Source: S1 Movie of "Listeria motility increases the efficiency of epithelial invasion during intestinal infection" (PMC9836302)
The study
The authors film Listeria grown at different temperatures, on glass slides and on pieces of mouse and human intestine, and use computer simulations to ask how bacterial movement affects contact with and entry into the gut lining.

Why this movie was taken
It is part of the basic description of bacteria in vitro, for one of two culture temperatures (the other is room temperature). Bacteria were grown overnight in broth at 37 °C with shaking, diluted, and put on an uncoated glass slide. The caption does not name the strain (the text mentions both EGD and a murinized InlA strain). Single panel, grey transmitted-light image (called bright field in the caption; a phase filter with a 20X objective in the methods), no fluorescent marker. Bacteria are the small bright objects. Coloured lines are automated cell tracks (Imaris), with colour encoding time. The methods give 250 ms between frames, 60 frames, about 15 s; printed clock is min:sec.msec. Scale bar 50 µm.

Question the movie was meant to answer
How much, and in what way, do bacteria grown at 37 °C move on a slide?

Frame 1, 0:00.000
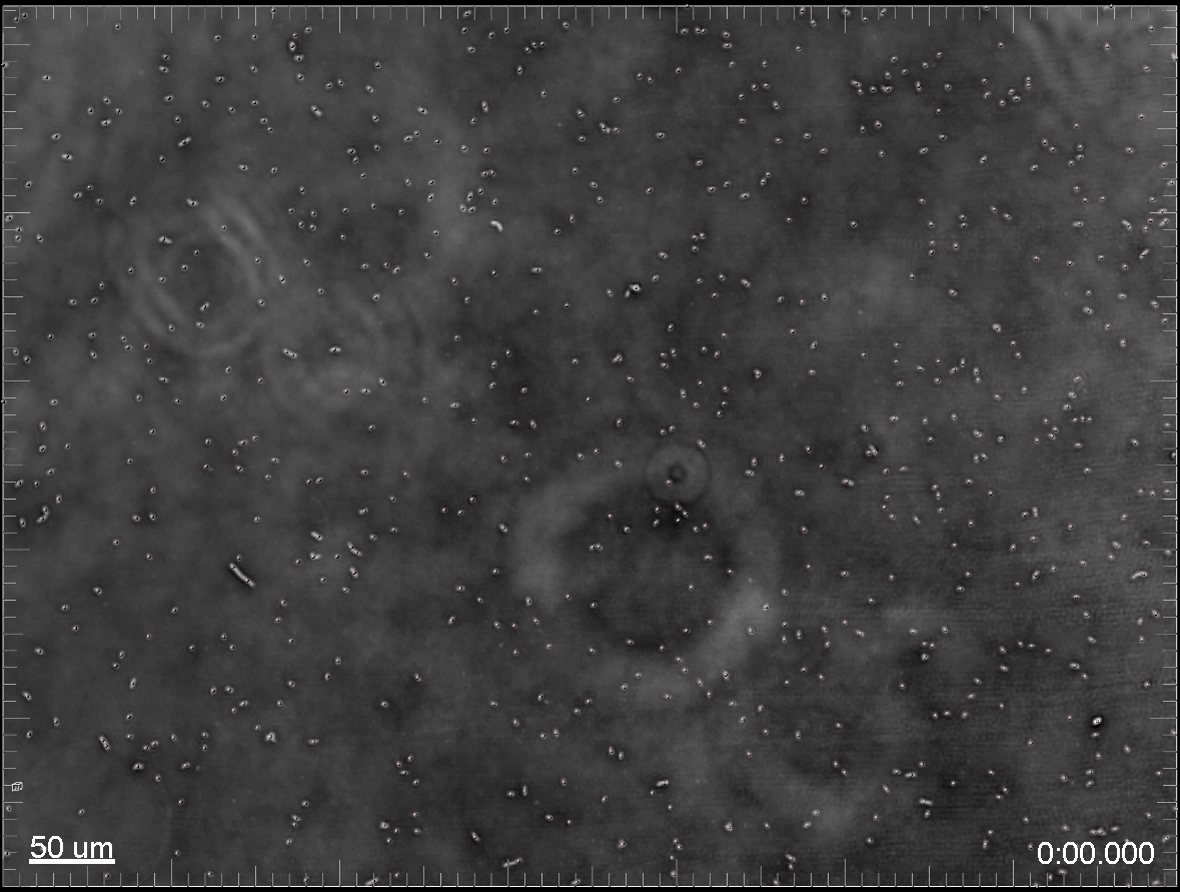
This system is a dilute suspension of *Listeria monocytogenes* on bare glass, with no host cells. The bacterium is a short Gram-positive rod that can swim with about four to six rotating flagella (PMC10470941), driven by membrane motors and steered by chemotaxis proteins that control turning. From other work, temperature gates this machinery. At about 30 °C and below, GmaR holds the repressor MogR off the flagellar genes. Near 37 °C, GmaR changes shape, lets go and is degraded, and MogR shuts down the flagellar genes (PMC3150276), though the tightness of repression probably varies between strains. Actin-based motility needs host cytoplasm, so it cannot operate here.

After overnight growth at 37 °C, most cells should therefore carry few or no flagella. The test is whether they only jitter by Brownian motion, which would carry a free cell roughly 3 to 5 µm in 15 s, drift together with the fluid, or include a swimming minority.

At time zero, about 600 bacteria lie scattered as singles and pairs, the pairs probably recently divided cells. A few form small groups, and one smooth body about 17 µm long is probably a filament or a chain. The cells are well dispersed, so individuals can be followed. With no tracks yet, this frame cannot show which cells are motile.

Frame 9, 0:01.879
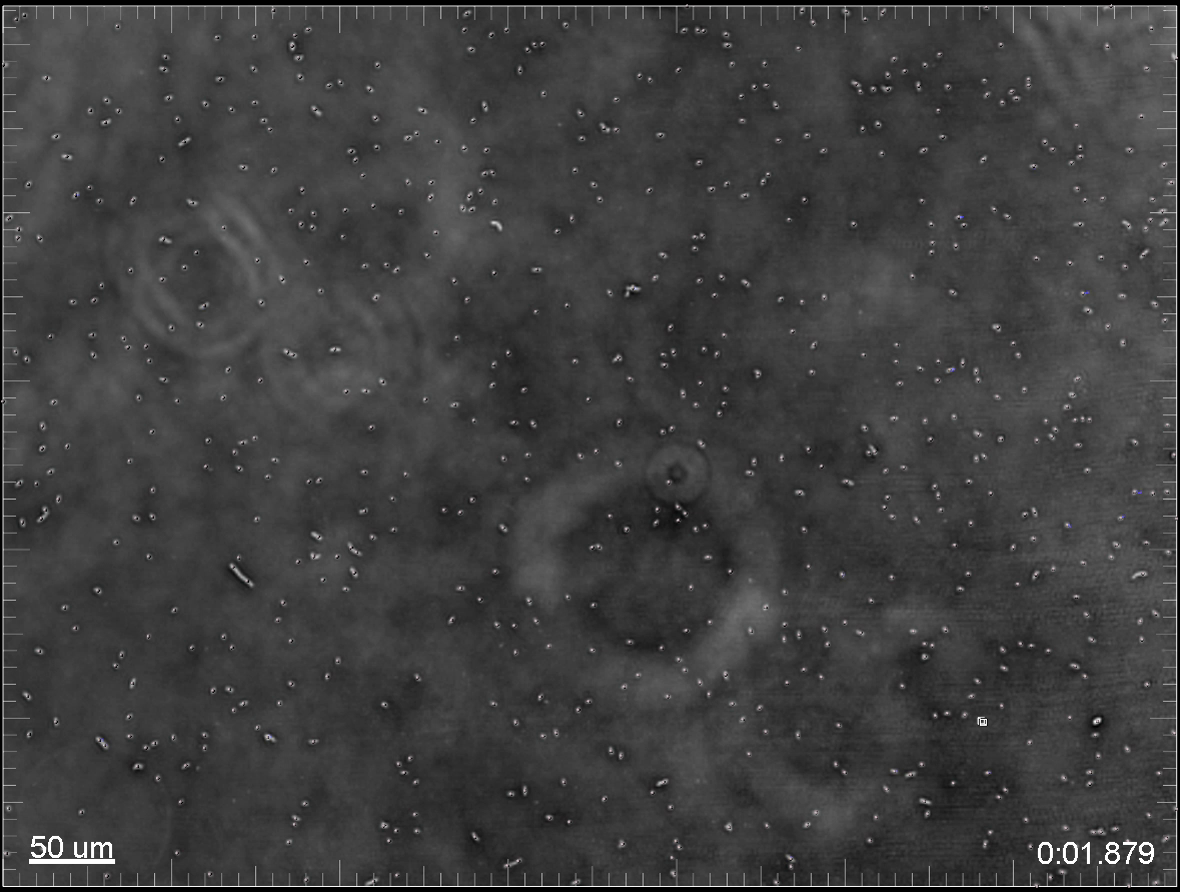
Almost the whole population stays put over these 1.9 s, as expected if growth at 37 °C left most cells without working flagella. From other work, *Listeria* swimming at 10 to 20 µm/s (PMC10470941 for the upper value) would cover 20 µm or more in this time, but the singles, pairs and long filament or chain typically shift by only a few tenths of a micrometre. Free Brownian motion would give 1 to 2 µm, so most cells are not even jittering freely. They have probably settled on or stuck to the slide, which would also hold back any flagellated cell.

The tracker now marks a handful of cells, mostly on one side of the field, with paths of up to 3 or 4 µm. These loose cells already head much the same way, which suggests weak flow past the held majority more than a rare motile minority. The paths are still short, and independent headings would favour swimming.

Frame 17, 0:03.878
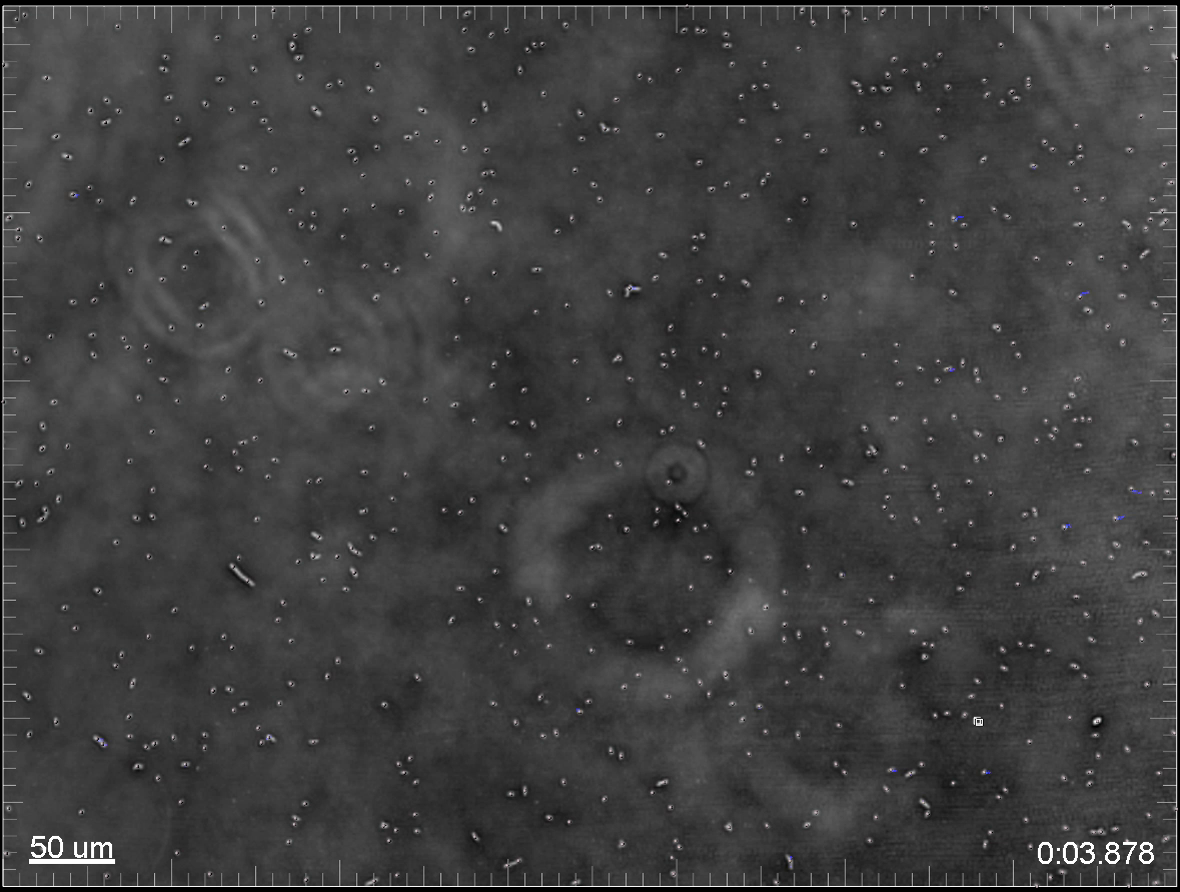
The population as a whole still does not swim. After another 2 s, nearly all singles and pairs and the long filament or chain hold their positions. A freely diffusing cell should by now have wandered about 2 µm, so these cells are probably resting on or stuck to the glass, and their stillness alone cannot prove that they lack flagella.

A few more cells now carry tracks, including some scattered away from the first cluster, but most paths are still only a few micrometres long. The longest reach roughly 5 µm, averaging little more than 1 µm/s, well below typical *Listeria* swimming. Several of these longer paths lie on the same side of the field and run roughly parallel, with slow, steady displacement. That fits loose cells nudged by a weak local current better than independently steered swimmers, though a slow or tethered flagellated cell remains possible.

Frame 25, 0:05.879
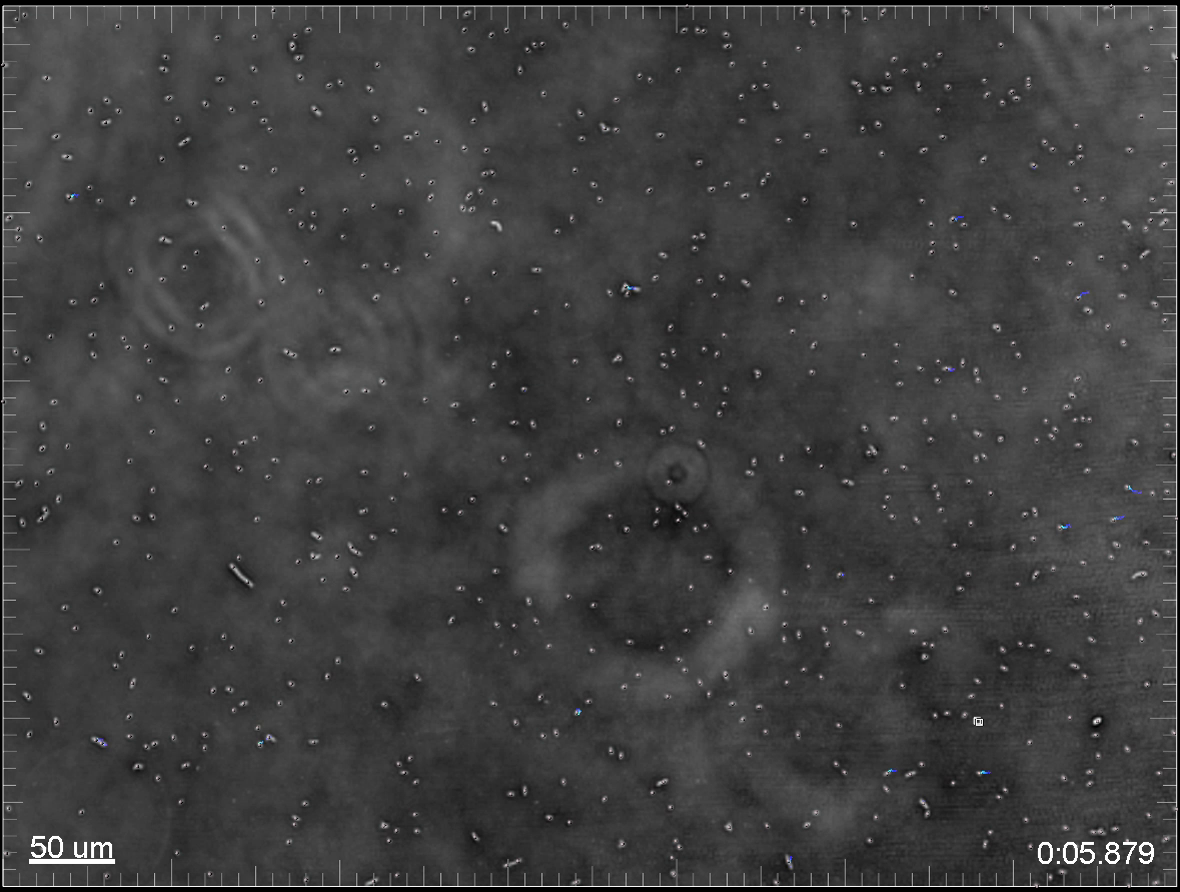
The tracked bacteria are probably being carried by fluid rather than swimming. The clearest paths extend by only about 2 to 3 µm in 2 s, and they lengthen in much the same direction, both in the original cluster and, less clearly, in a few cells far across the slide. Independently steered flagellated cells should head different ways, and unbiased Brownian steps should not line up. The current is therefore probably broader than the local one I suggested, perhaps from evaporation or settling of the fluid film, and seen only in cells not held by the glass. The roughly steady pace of 1 to 1.5 µm/s, with no runs or sharp turns, fits that.

Almost all other singles, pairs and the long chain or filament keep their places, so adhesion still dominates. This agrees with flagellar repression at 37 °C but does not show it, since a stuck cell could still carry flagella. A weak swimmer among the drifting few cannot be excluded.

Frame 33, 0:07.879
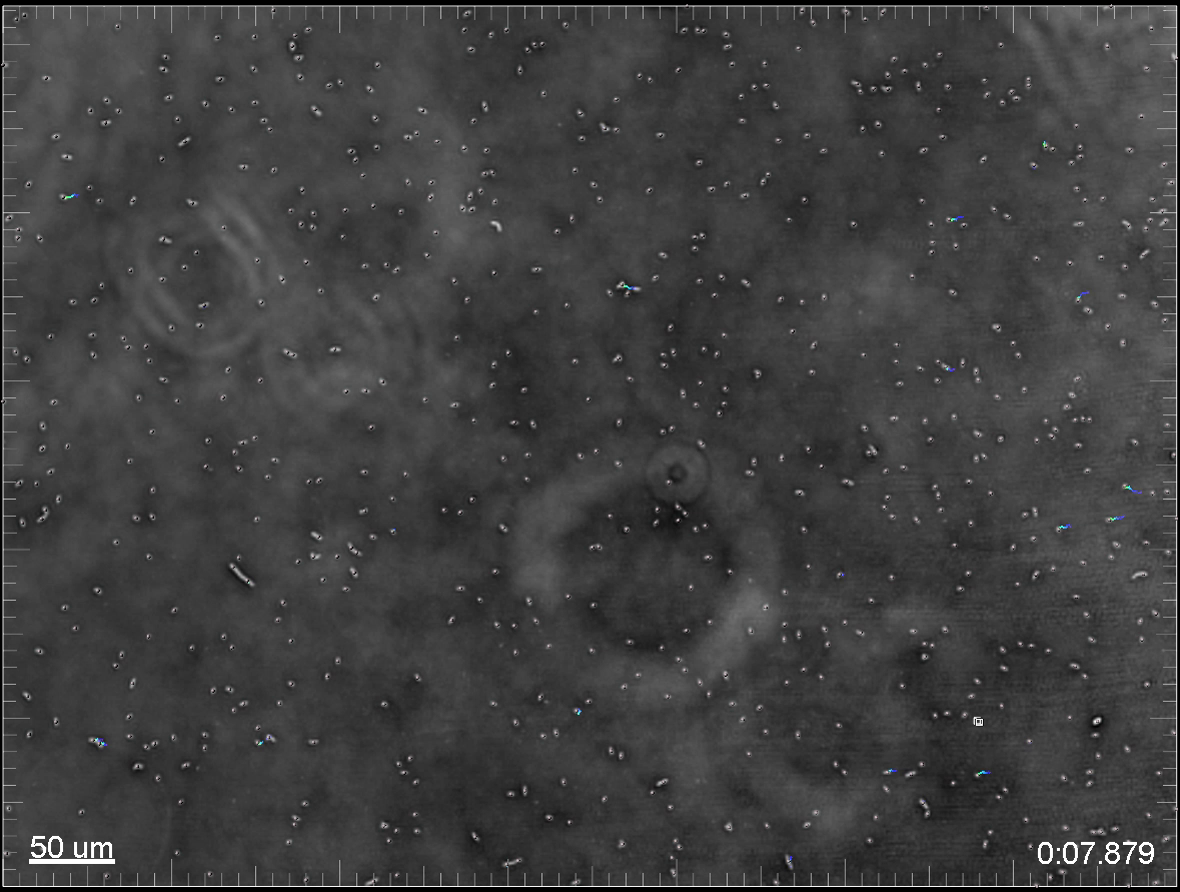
The loose minority keeps drifting while the attached majority stays still, and no cell begins to swim. The longest paths, including those of cells far apart on the slide, grow by about 1.5 to 3 µm in 2 s. They still head roughly the same way and now total about 7 to 9 µm. Free diffusion would give a cell about 2 to 4 µm by now, in any direction, so shared drift in the fluid remains the best explanation. The stage is not moving, because the stuck cells hold their places.

One pair of joined cells shows how the glass and the flow probably compete. Since the start its leading end has crept about 5 µm in the drift direction while the pair swung round by about 30°, and it has now bent at the junction between the two cells. A pair partly held at its trailing end, pulled round by the fluid and flexing at the division site, would move this way. Several other tracked cells barely add to their paths, probably because they also catch on the glass. Nothing resembles the fast, turning runs of flagellated *Listeria*. That fits MogR repression at 37 °C, but flagella are not visible here and adhesion could hide them.

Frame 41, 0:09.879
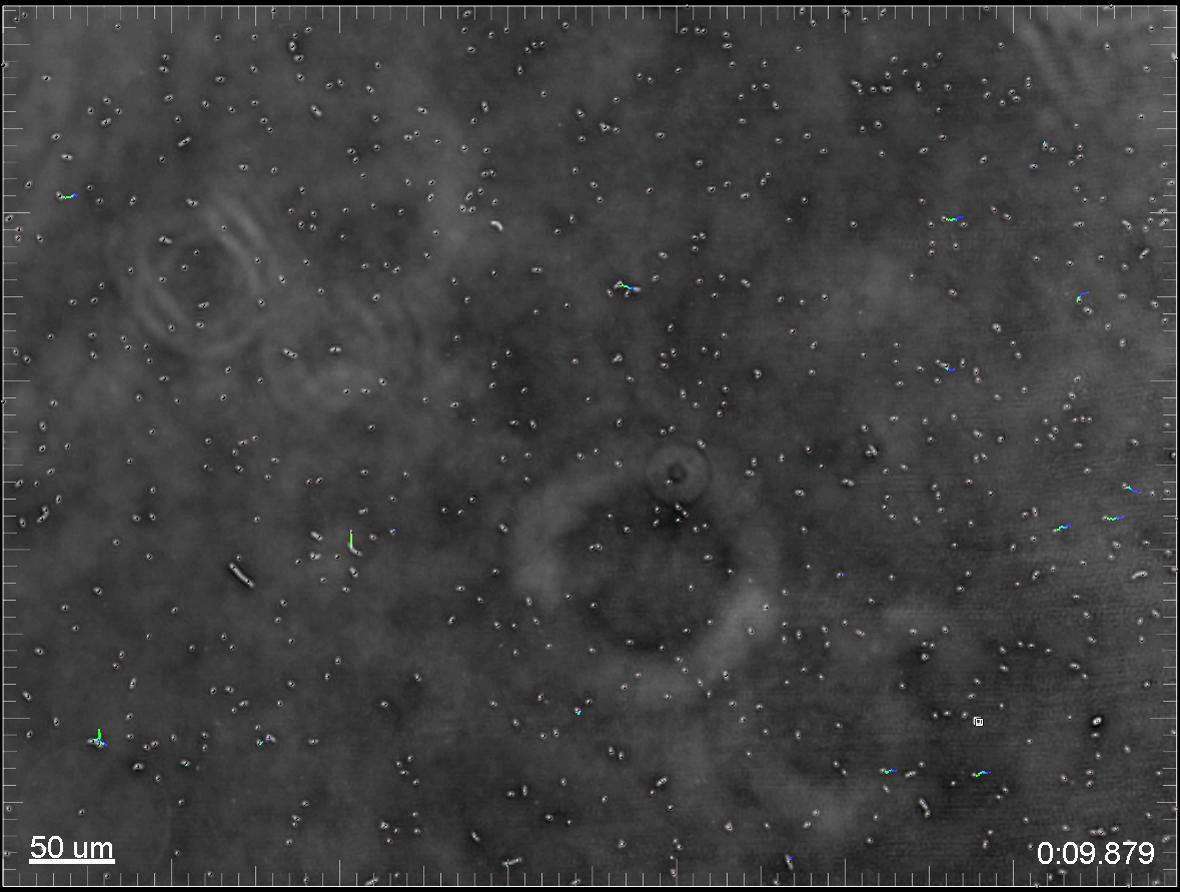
The slow drift of loosely held bacteria continues, while the swinging pair has come to rest. Its leading end no longer advances and it lies bent in the position it reached about 2 s ago, probably because both cells now touch the glass. Several established tracks extend another 1 to 3 µm the same way, the longest now roughly 10 to 11 µm in about 10 s, while others stall. That fits weak flow carrying loose cells between brief contacts with the glass. The attached majority, including the long filament or chain, has not moved.

Two tracks gain nearly straight stretches of about 8 to 9 µm across the drift, one on the pair and one on a curved resting rod. Each outward stretch appears within a single 0.25 s step, which would need more than 30 µm/s, faster than *Listeria* usually swims. Neither bacterium leaves its place as its stretch appears, and the pair's track returns to it at the next step. No cell is visible at the far end beforehand. The tracker has therefore probably made false detections on empty glass, and these stretches give no evidence for a swimmer escaping flagellar repression.

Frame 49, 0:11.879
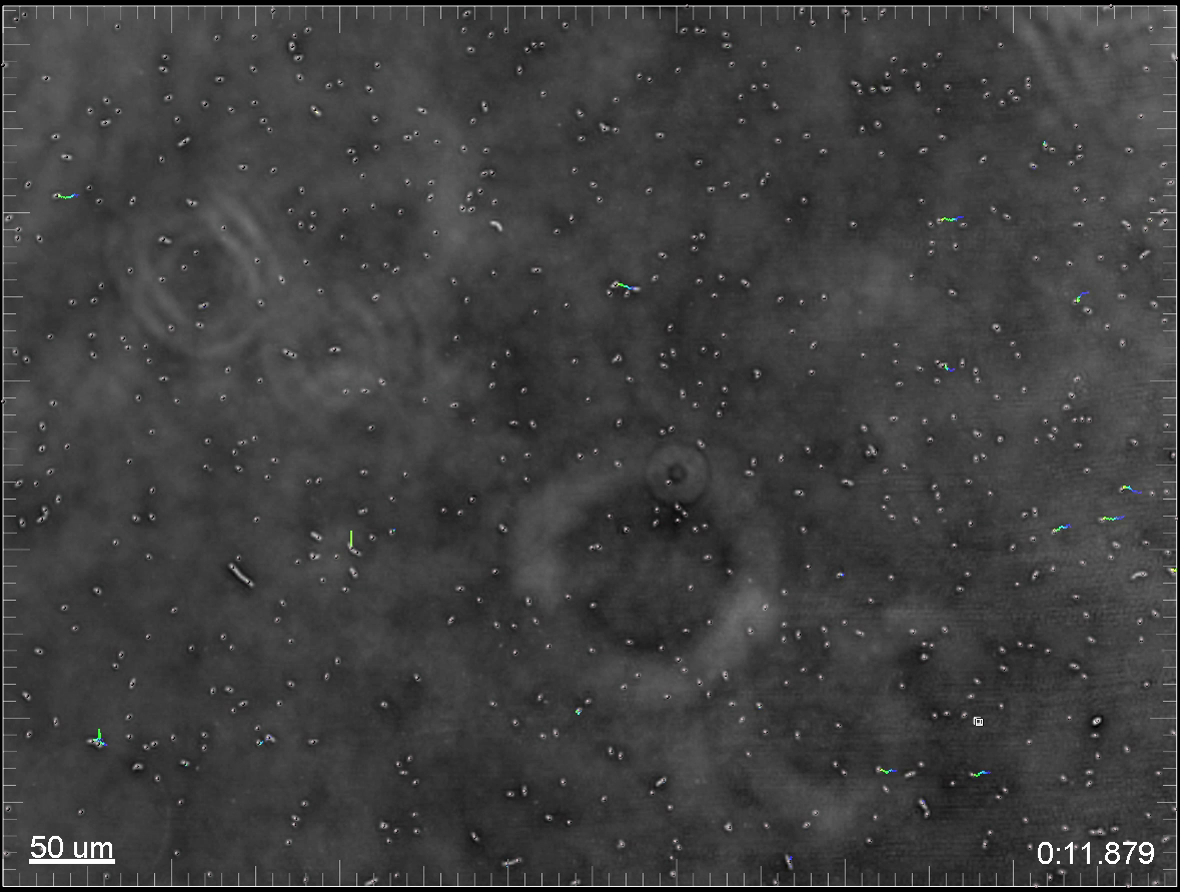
Loosely held bacteria keep drifting with the fluid, and the case for fast swimmers falls away. The curved rod with the second abrupt stretch has kept its place throughout, and its track returned to it at the next step, leaving nothing at the far end. The first stretch has not changed either, and the bent pair still rests. Both stretches are therefore best read as tracking errors, not bursts by flagellated cells.

Several established paths extend another 1 to 3 µm in the shared direction, at about the same pace as before. The longest now spans roughly 13 µm, about three to four times what diffusion alone would typically give. Other tracked cells barely advance, probably because the glass holds them. A newcomer slips in from the edge of the field and moves slowly the same way, so the fluid also brings in loose cells from outside. The attached majority and the long filament or chain still do not move. Overall, passive transport and adhesion explain the population's behaviour, consistent with flagellar repression at 37 °C.

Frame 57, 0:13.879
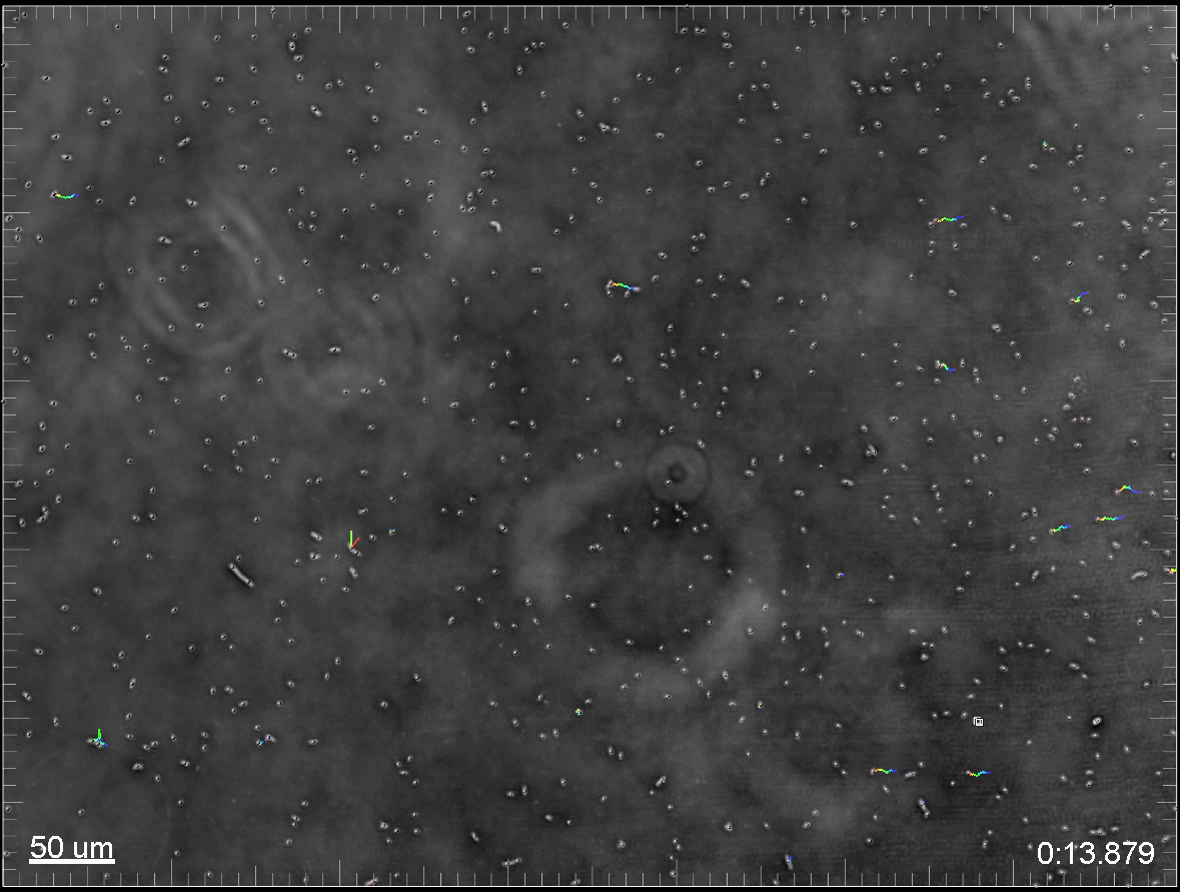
Loosely held bacteria are still carried by the fluid while the attached majority and the bent pair stay put. The curved rod's track gains another straight stretch of about 6 µm at 0:12.6, at a sharp angle to the first. The rod itself does not move. The track is back on it at the next step, then touches the same far point again at 0:13.6 and returns. A cell turning and swimming off would leave its place, so this is probably another tracking error, repeated at one spot of empty glass. The earlier stretch on the pair has not changed.

The established drifters advance another 1.5 to 3.5 µm in their shared direction, the longest now spanning roughly 14 to 16 µm, several times what diffusion would give. No cell in view behaves like a swimmer, as expected if flagellar genes are largely repressed at 37 °C, though adhesion could also hide motility.

